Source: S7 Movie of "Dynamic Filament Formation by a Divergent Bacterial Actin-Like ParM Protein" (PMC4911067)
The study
The authors place parts of the parMRC partitioning system of the Staphylococcus aureus plasmid pSK41 into a foreign, rod-shaped host, E. coli. The system consists of ParM (an actin-like protein known to polymerise in vitro), ParR (a DNA-binding protein) and parC (the DNA repeats ParR binds). They use fluorescence microscopy to study how ParM behaves in living cells.

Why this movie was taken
It is one of a series testing different combinations of system components. Live E. coli DH5α cells carry two plasmids: pSK9026, expressing ParM-YFP, and pSK9095, expressing full-length ParR from the par promoter but lacking parC. Mid-logarithmic cells lie on an agarose pad. Single panel, greyscale; brightness reports ParM-YFP. Cell outlines are not marked. Widefield fluorescence, 100x oil lens, one image every 10 s for 5 min (31 frames); series were aligned to correct x-y drift. No clock or scale bar is visible.

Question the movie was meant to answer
How is ParM-YFP arranged in cells that have ParR but no parC, and does that arrangement change over five minutes?

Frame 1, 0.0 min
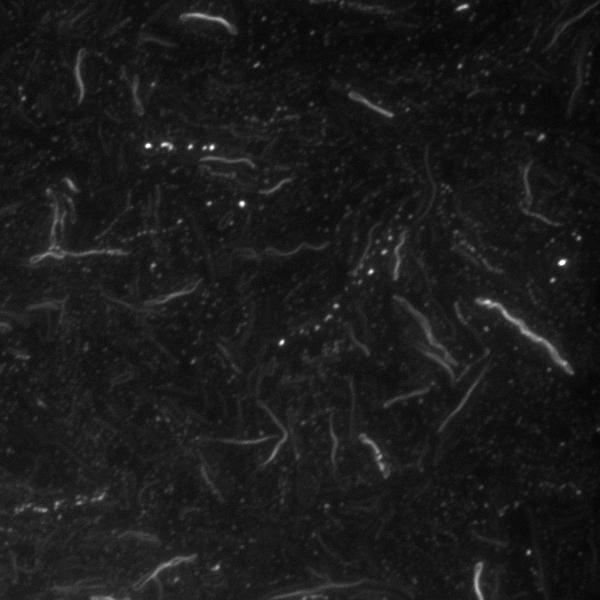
In a plasmid-partitioning system of this type, ParR binds the parC repeats to form a DNA-protein complex, and ParM filaments acting on that complex move plasmid copies apart so that both daughter cells inherit one. The best-studied relative, ParM of plasmid R1, grows and collapses unless ParR-parC stabilises its ends; whether the pSK41 protein behaves this way in cells is open. Here E. coli supplies ParM-YFP and ParR but no parC, so ParR lacks its normal DNA platform. The test is whether ParM still assembles, and whether its assemblies then turn over.

ParM-YFP is already polymerised in many cells, so assembly does not need parC here. It forms long, often gently curved or wavy filaments, probably running along the cells' long axes, though outlines are invisible. The brightest and thickest are probably bundles, since single polymers are far thinner than light can resolve. Other cells seem to hold ParM-YFP as foci, some in rows like beads along a cell, which could be short polymers, clusters or optical sections through a coiled filament. The mixture of strong and faint structures probably reflects unequal expression between cells, plus focal depth. One frame cannot show whether any of these are growing, shrinking or static.

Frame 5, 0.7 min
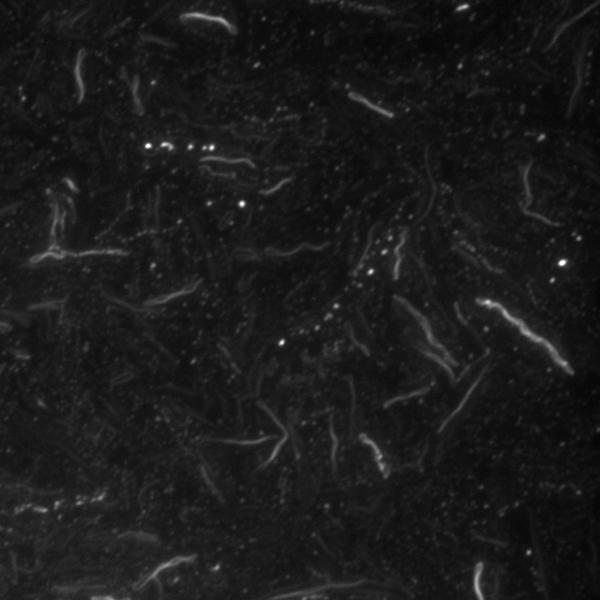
ParM-YFP shows no visible growth, shrinkage or collapse over these 40 seconds: the long filaments keep both ends in place, and even the bends and waves along the brightest bundle persist. In R1 ParM, unstabilised filaments can lengthen and then disassemble within tens of seconds, so a comparable cycle should already have shown itself here in at least some cells. The ParM structures are therefore stable on this timescale without parC, probably helped by bundling. ParR might also stabilise them, but this movie alone cannot test that, nor whether the YFP tag slows turnover.

Nearly all foci in rows also keep their spacing, so these are likely large, confined or parts of one dimmer, continuous structure. One small focus in the long diagonal row is an exception: it shifts by more than half its own width while its neighbours stay put. It is probably a loosely held ParM cluster, so not every assembly is anchored. Constant length does not prove that subunits are frozen, because uniformly labelled ParM could exchange or treadmill inside a bundle without changing its outline.

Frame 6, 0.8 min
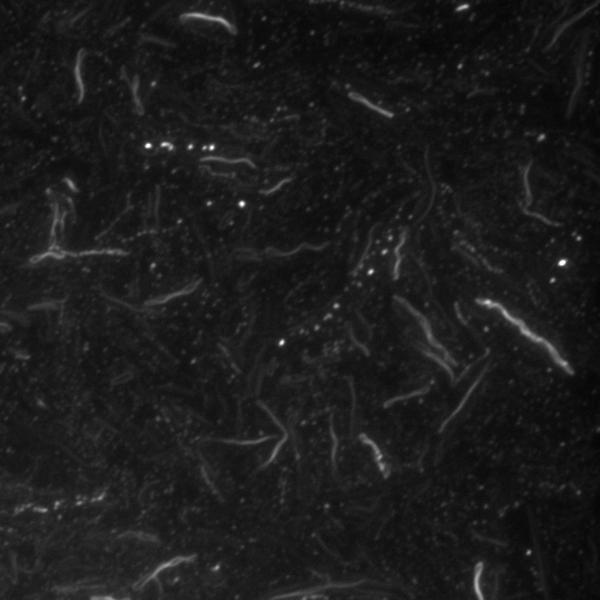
ParM-YFP did not visibly rearrange over these 10 seconds. The filaments keep their lengths, ends and bends, no new filament appears, and the foci stay in their rows.

Stability is not limited to the brightest bundles: several dim, thin filaments also hold both ends in place. If thick bundling alone protected ParM, the thinnest assemblies should probably be the first to shorten, and they do not. Dimness may partly reflect focal depth, though, so some of these could still be bundles.

The lack of new filaments alongside the lack of loss suggests that ParM assembly in these cells is near a steady state, with little net addition or removal of subunits. Slow growth below the resolution of light over 10 seconds remains possible, so the later minutes are the stronger test.

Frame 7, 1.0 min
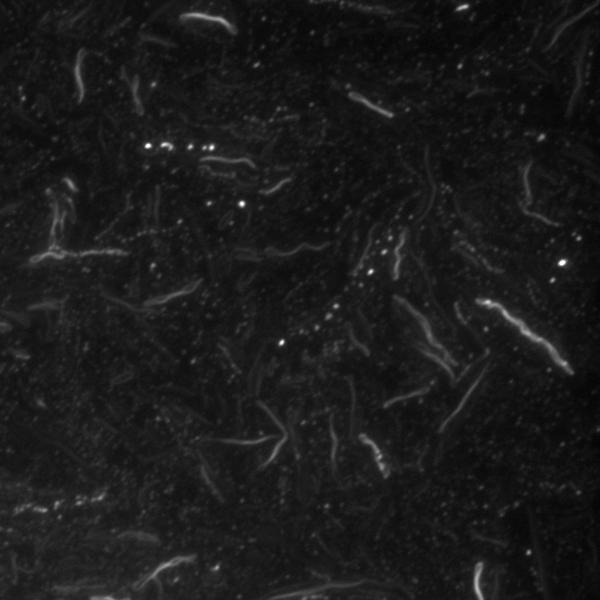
ParM-YFP again holds its arrangement: one minute into the movie, bright bundles and dim filaments alike keep their ends and bends, with no clear growth, collapse or new assembly. The population therefore shows no sign of the repeated growth and collapse described for unstabilised R1 ParM, although slower turnover remains possible.

The bright row of foci gives a hint about its structure. One member is a short arc rather than a round spot, and it keeps both its curvature and its place among its neighbours. A loose cluster would probably tumble or change shape, so the arc is more likely a short polymer, or the in-focus part of a longer curved one. The rounder foci beside it could be similar pieces too short to resolve.

The faintest specks do differ between images, but they are close to the noise, so they are not good evidence for mobile ParM.

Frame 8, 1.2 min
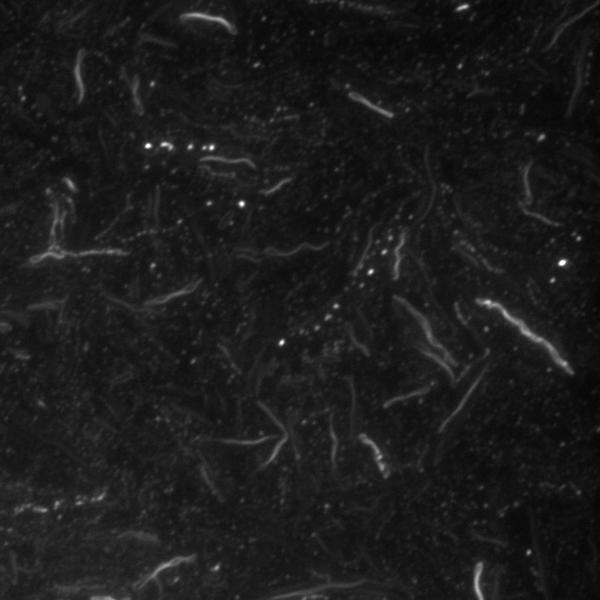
ParM-YFP again shows no net growth, loss or rearrangement: about 70 seconds into the movie, the filaments keep their ends and bends, including the gentle waves of the dimmer ones.

The long diagonal row of foci adds something. Its members differ in brightness, and both their order and their relative brightness persist, with no focus visibly fading while a neighbour gains. ParM is therefore not being measurably redistributed between foci, although balanced exchange with a soluble pool would look the same. The row is long enough that it may span more than one cell, which cannot be settled without outlines.

Neighbouring filaments that run close together or meet at an angle also stay distinct, without zipping together or sliding apart. Cell envelopes probably separate some of them, so this says little about whether ParM filaments can bundle with one another.

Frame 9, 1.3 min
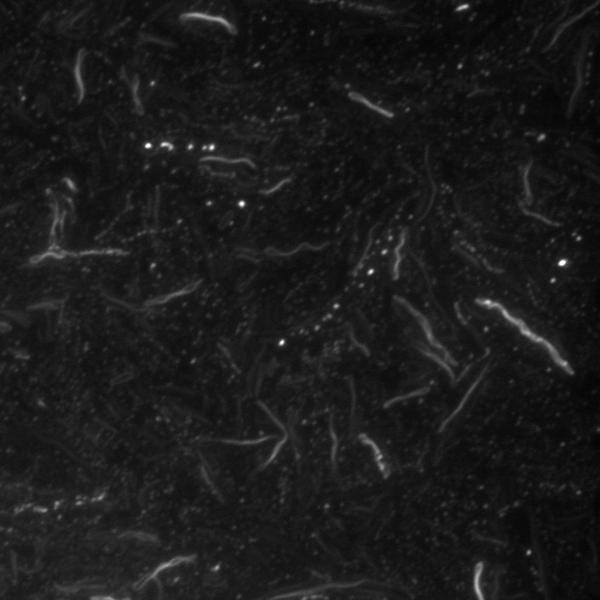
ParM-YFP shows no net assembly, loss or movement over these 10 seconds. Both ends of the long filaments and the spacing of the foci hold, and the slight differences among the faintest strands are no larger than flicker or small focus shifts.

The brightest bundle carries uneven brightness along its length, including a bright patch close to one end, and this pattern stays in place. If the ParM lattice were sliding or treadmilling between fixed ends at the speed of R1 ParM growth, such marks should probably shift visibly within 10 seconds. This weakens the earlier idea of treadmilling, but does not exclude it, because bends or overlaps set by the cell's shape could keep bright places fixed while subunits pass through.

A dimmer bundle nearby appears to split into two strands near one end, which supports bundling within a cell. The fork neither opens nor closes, so the strands are not visibly zipping together or separating.

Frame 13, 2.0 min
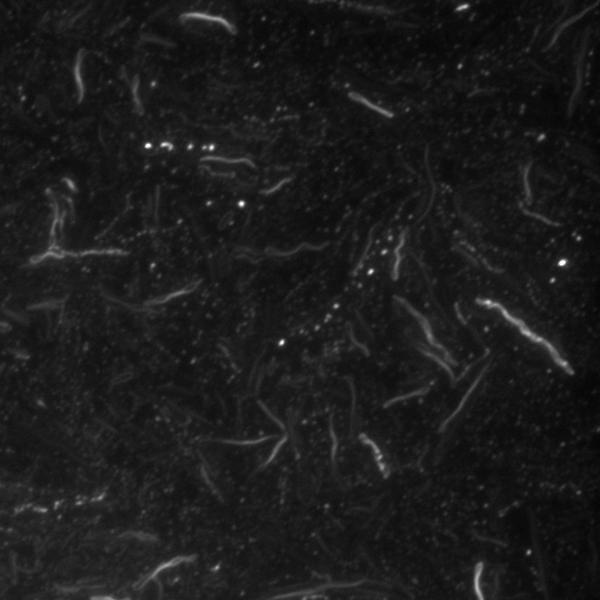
ParM-YFP remains in a standing arrangement two minutes in. Over these 40 seconds the long filaments keep their ends and bends, the foci keep their order, and the forked bundle neither zips shut nor splays further. Strands lying side by side this long without merging or separating are probably held by crosslinks or by the cell's confines.

One short, thick ParM structure links the two forms seen so far: it is fairly smooth near one end and broken into closely spaced bright segments toward the other, and this banding persists. Filaments and rows of foci may therefore be related arrangements of the same polymer. The segments could be turns of a tight coil, overlapping short polymers or local differences in bundle thickness, which widefield imaging cannot separate. Because the bands neither travel nor fill in, the structure is not visibly rotating, sliding or annealing, although subunits could still exchange in place.

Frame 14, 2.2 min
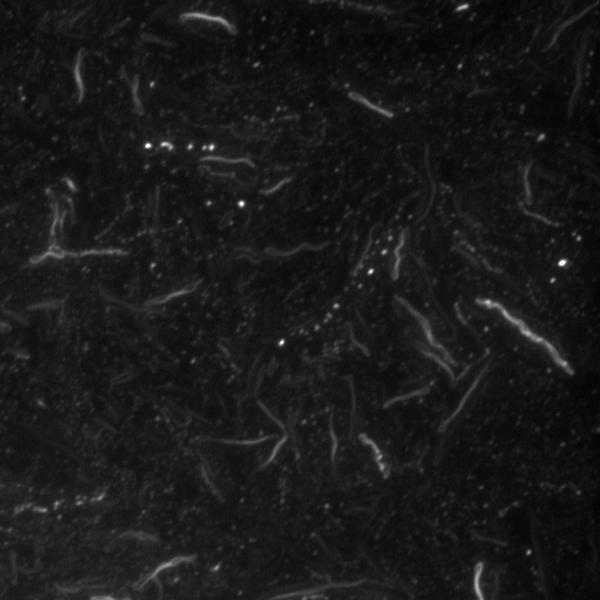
ParM-YFP shows no net growth, loss or rearrangement over these 10 seconds. The forked bundle, the segmented short structure and the rows of foci all keep their form, and the small differences among the dimmest strands are within flicker.

The filaments also show little sideways motion. A thin polymer loose in the cytoplasm should bend and swing with thermal motion between images, especially at its tips, yet even the slender, dim filaments keep their curves and tip positions. They are therefore probably stiffened by bundling, pressed against the envelope or held by the crowded cell interior. Attachment to the nucleoid is also possible, since ParR binds DNA and might hold weakly to sequences other than parC, but nothing here tests that.

This mechanical stillness is separate from subunit turnover: a filament can stay in place while its subunits exchange, which would need photobleaching recovery to detect.

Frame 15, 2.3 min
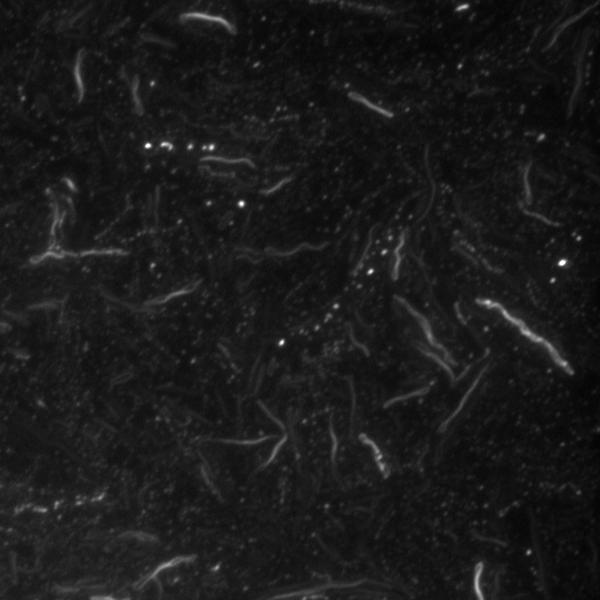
ParM-YFP shows no net assembly, loss or movement over these 10 seconds. The brightest bundle keeps its bends and bright patches, the forked bundle keeps its gap, and the foci hold their places. The dimmest strands vary only within flicker.

The number of filaments makes this stillness more informative. Roughly two dozen distinct filaments have been followed for over two minutes, adding up to the better part of an hour of filament time with no clear collapse. If each had a lifetime of a minute or so, most should have disappeared by now and others formed in their place. The mean lifetime of these ParM assemblies is therefore probably many minutes at least, well beyond that of unstabilised R1 ParM in other work. This applies to the visible assemblies: single short polymers could still form and vanish within the faint, noisy background.

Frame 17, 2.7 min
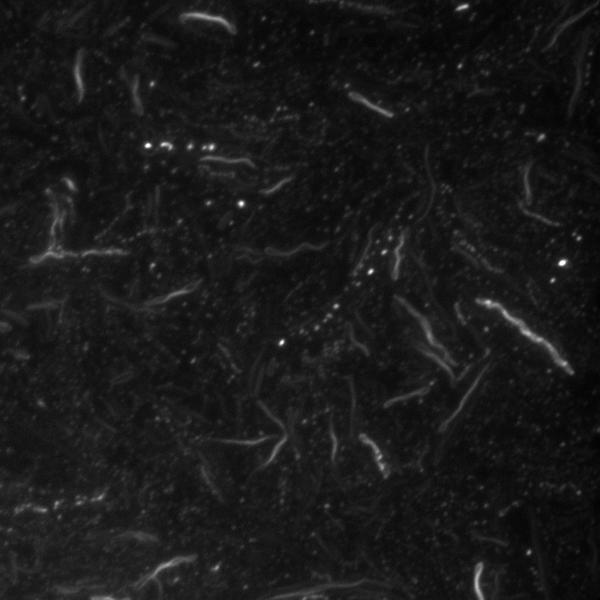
ParM-YFP shows no net growth or loss over these 20 seconds. The long filaments keep both ends, the segmented structure keeps its bands, and a few faint strands sharpen or blur no more than small focus changes would explain.

Three filaments whose ends nearly meet have not drawn together. Two hold their lines, while the third, curved one has bowed very slightly since the start, by a fraction of its apparent width. They probably lie in separate cells touching at their poles, rather than forming one ParM array radiating from a shared centre.

The stillness may also bear on the host. The outermost foci of the bright row, if they lie in one cell, keep their separation to within about 1% over 2.7 minutes, whereas a cell doubling every 25 minutes would lengthen by about 8%. Either growth on the pad is slow or the foci are not carried along by it; without outlines these cannot be separated. This adds a caveat: if the cells' metabolism is slowed, ParM turnover, which probably depends on nucleotide hydrolysis, could be slowed too. The stability may therefore not be wholly a property of the polymer.

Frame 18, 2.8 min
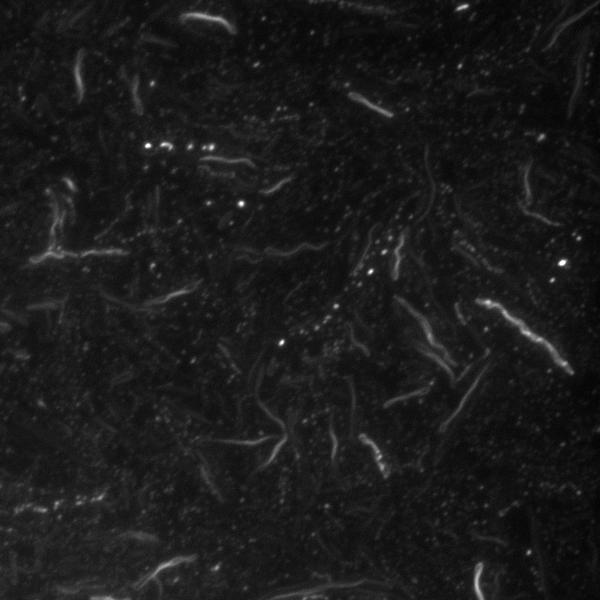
ParM-YFP shows no convincing net growth or loss over these 10 seconds. The brightest bundle, the forked bundle, the segmented structure and the rows of foci all persist.

One apparent change is worth separating from polymerisation. Of the three filaments that nearly meet, one now reads as a longer, continuous curve leading away from the meeting point. Its dim outer part was already present along the same path, and it sharpens along its length at once, whereas subunit addition should advance a tip. Fine detail becomes crisper across the whole field in the same image, empty background included, so clearer imaging is the likelier cause than growth of ParM.

The part of this filament nearest the meeting point does shift sideways a little, while the other two arms hold still. That is a slight bend, or a different depth of a tilted filament coming into view, and not a change in length.

Some "ends" of dim filaments may therefore be places where ParM falls below visibility, so fixed ends there are poorer evidence against growth or shortening. The bright, sharply focused bundles remain the stronger evidence for stability.

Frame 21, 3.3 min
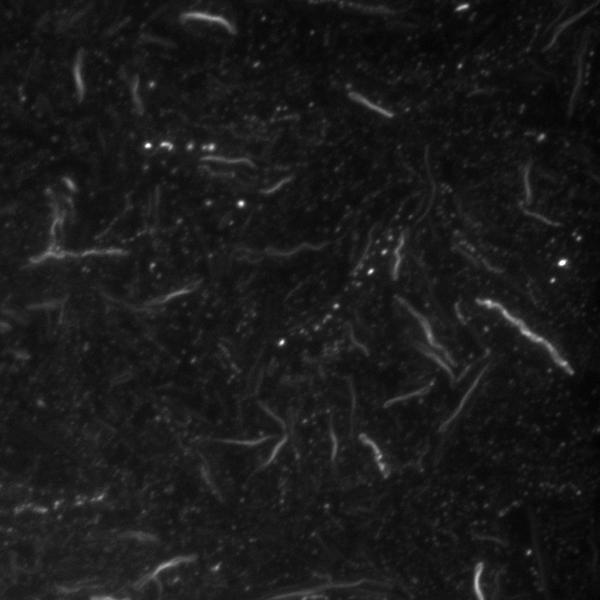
ParM-YFP shows no clear assembly or collapse over these 30 seconds, but one filament bends. At the three-way meeting point, the part of the curved filament nearest the other two has bowed sideways by more than half its apparent width since the start, most of it in the last 40 seconds, giving it a gentle S shape. The other two arms hold their lines. Its polymer is probably only loosely held over that stretch, although a tilted filament seen at a slightly different depth could also look displaced.

Its outer part, which had sharpened, is fainter again along the old path. This fits a field-wide softening of the image better than depolymerisation. In several unrelated filaments the tips begin to fade together while their middles hold or brighten. Tips retreating in step across separate cells are more easily explained by focus leaving filament ends that curve away in depth than by simultaneous subunit loss, but the latter is not excluded.

The brightest bundle keeps its ends and bright patches, the two strands of the forked bundle stay separate, and the short structure keeps its segments, so the case for long-lived ParM assemblies without parC still stands on these.

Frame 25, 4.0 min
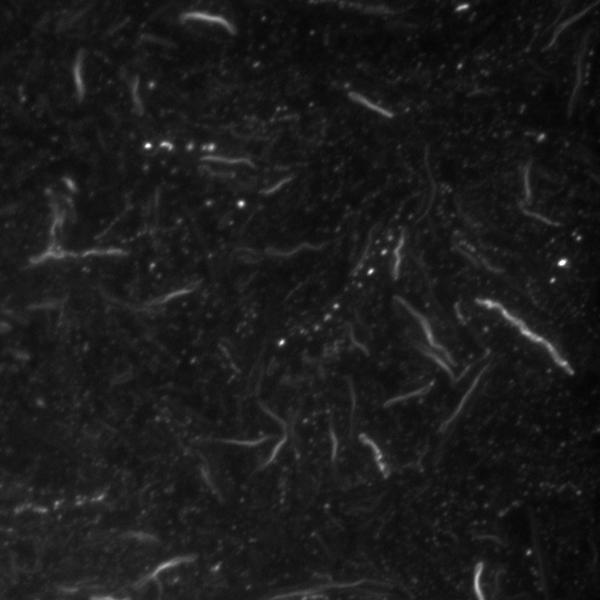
ParM-YFP shows no net growth, loss or rearrangement over these 40 seconds, so its assemblies have now stood for four minutes without parC. The brightest bundle keeps its ends and bright patches, the forked bundle keeps its gap, and the rows of foci keep their order. The curved filament at the three-way meeting point holds its new bend without moving further, so the bowing was a single slow shift and not the start of a sweeping motion. Several other filaments still have faded tips and brighter middles; they stay on the same paths, which fits a lasting focus change better than collapse.

The stillness matters for how ParM could work. R1 ParM, in other work, finds plasmids by repeatedly growing and collapsing, so its filaments keep sampling new parts of the cell (PMC5539076). The visible filaments here do no such searching. The pSK41 system may therefore find or move plasmids another way, or may need the ParR-parC complex, absent here, to make ParM dynamic. Only a comparison with cells carrying parC could separate these.

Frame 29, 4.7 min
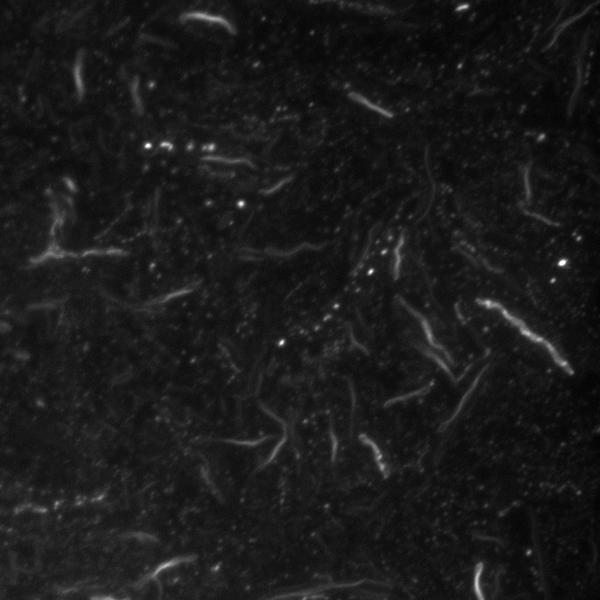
ParM-YFP filaments show no net growth, loss or rearrangement over these 40 seconds, so they have kept their form for nearly the whole movie without parC. The brightest bundle keeps its ends and bright patches, the forked bundle its gap and the segmented structure its bands. Almost all foci hold still, but the one small focus of the long diagonal row that shifted earlier now moves again, by about its own width, while the foci around it stay in place. It is the clearest real movement of ParM here, and it is probably a free or weakly held cluster, not filament growth.

Two dozen filaments followed for 4.7 minutes give nearly two hours of filament time without a clear collapse, so typical lifetimes are probably tens of minutes, if the filaments behave independently. Such polymers must have formed before imaging began and may outlast much of a cell cycle. At division a cell would then have to cut a long bundle or pass it to one daughter, but no such event is visible here.

ParM is thus arranged as standing filaments and mostly fixed foci with ParR but no parC. Whether ParR contributes requires cells lacking it, and subunit exchange within the filaments remains untested.

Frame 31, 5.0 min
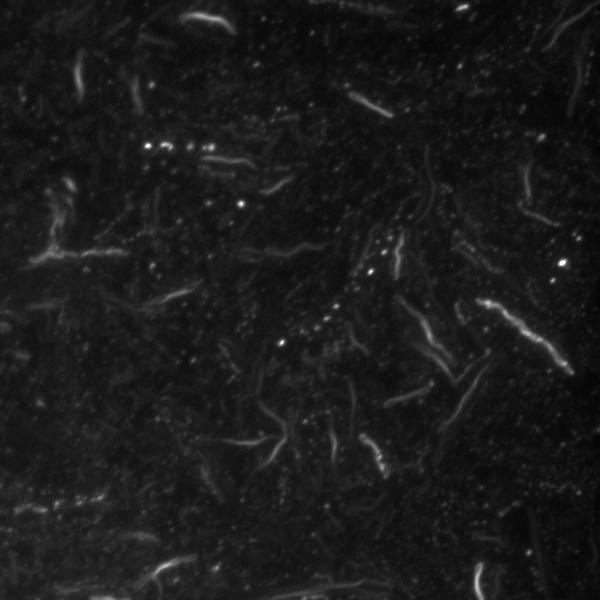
ParM-YFP ends the movie in essentially the arrangement it began with: over these last 20 seconds the bright bundles keep their ends and bends, the forked bundle stays open, the segmented structure keeps its bands and nearly all foci keep their places.

Compared with the start, several filaments have dimmer tips and brighter middles, and two now look about 15 and 28% shorter. The fading is thus strongest at the tips, as depolymerisation might look. But it came on gradually and partly in step across separate cells, with overall softening of the image, while the brightest bundle kept its full length. Focus leaving the ends of curved filaments is the likelier cause, although slow loss from some tips cannot be ruled out. Overall brightness has not fallen, so bleaching is not needed to explain it.

The two forms of ParM do not visibly interconvert: no row of foci joins into a filament, and no filament breaks into foci. Each cell's pattern was therefore probably set during earlier assembly, perhaps by its ParM level or its ParM-to-ParR ratio, which is unknown because ParR is unlabelled.

The earlier estimate of lifetimes in the tens of minutes needs tempering: it assumes a constant chance of collapse, and five minutes cannot reveal rarer or cell-cycle-linked disassembly. What the movie does establish is that visible ParM assemblies persist for five minutes without parC.

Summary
In a ParMRC system, ParR binds parC to form a DNA-protein complex, and ParM filaments acting on that complex separate plasmid copies. Here E. coli makes ParM-YFP and ParR without parC. At 0.0 min ParM is already assembled as straight, curved or wavy filaments, the brightest probably bundles, and as foci, some in rows. From 0.0 to 5.0 min no filament clearly appears or collapses. The brightest bundle retains its length, bends and bright patches, the forked bundle stays open, and nearly all foci hold their places. Small exceptions exist. The curved filament at the three-way meeting point bows sideways by more than half its apparent width, mainly between 2.7 and 3.3 min, and then holds its new shape. One small focus in the long diagonal row wanders by up to about twice its own width. Several filaments gradually dim at their tips and brighten in their middles, partly in step with a softening of the whole image from about 2.8 to 3.5 min, so focus change is likelier than shortening, though slow loss from some tips is not excluded. Visible ParM assemblies are therefore long-lived here, unlike R1 ParM, which in other work cycles through growth and disassembly unless capped by ParR-parC (PMC5539076). Subunits could still exchange in place.

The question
ParM-YFP is arranged as long filaments or bundles in many places and as single or aligned foci in others, and this arrangement barely changes over five minutes. The movie answers this clearly for bright, in-focus structures, and only partly for dim strands and filament tips, whose ends may leave focus, and for positions within cells, because outlines are missing. Companion movies give the contrast. With the full system, ParM structures reshape within a minute at the same imaging rate, while cells with neither ParR nor parC, or with parC but no ParR, hold standing filaments much like these. ParR is therefore not needed for the stability, and ParR alone is not enough to make ParM dynamic here. Subunit turnover was not tested in these cells; in cells lacking both ParR and parC, bleached filament regions stay largely dark for about three minutes.

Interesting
1. ParM forms rows of separate foci in some places and continuous filaments in others, without visible interconversion, and one small focus moves while its neighbours do not. Cells may differ in ParM or ParR level, or the fixed foci may be in-focus parts of one curved polymer while the mobile one is a free cluster. The difference is clear, the cause uncertain. Three-dimensional super-resolution imaging and graded expression with labelled ParR would test it.

2. Some ParM filaments are wavy, one short structure is segmented, and one filament bows during the movie. This could reflect coiling against the envelope, overlapping short polymers or slack between anchored stretches. I am moderately sure the patterns are real, but not that they are helical. Electron cryotomography and a membrane stain would help.

3. ParM strands lie side by side or fork without zipping together or separating. They may be crosslinked, possibly by ParR, or simply confined or in neighbouring cells. Confidence in any link is low. Membrane staining, ParR deletion and untagged ParM would separate these; photobleaching one strand would show whether its subunits exchange.

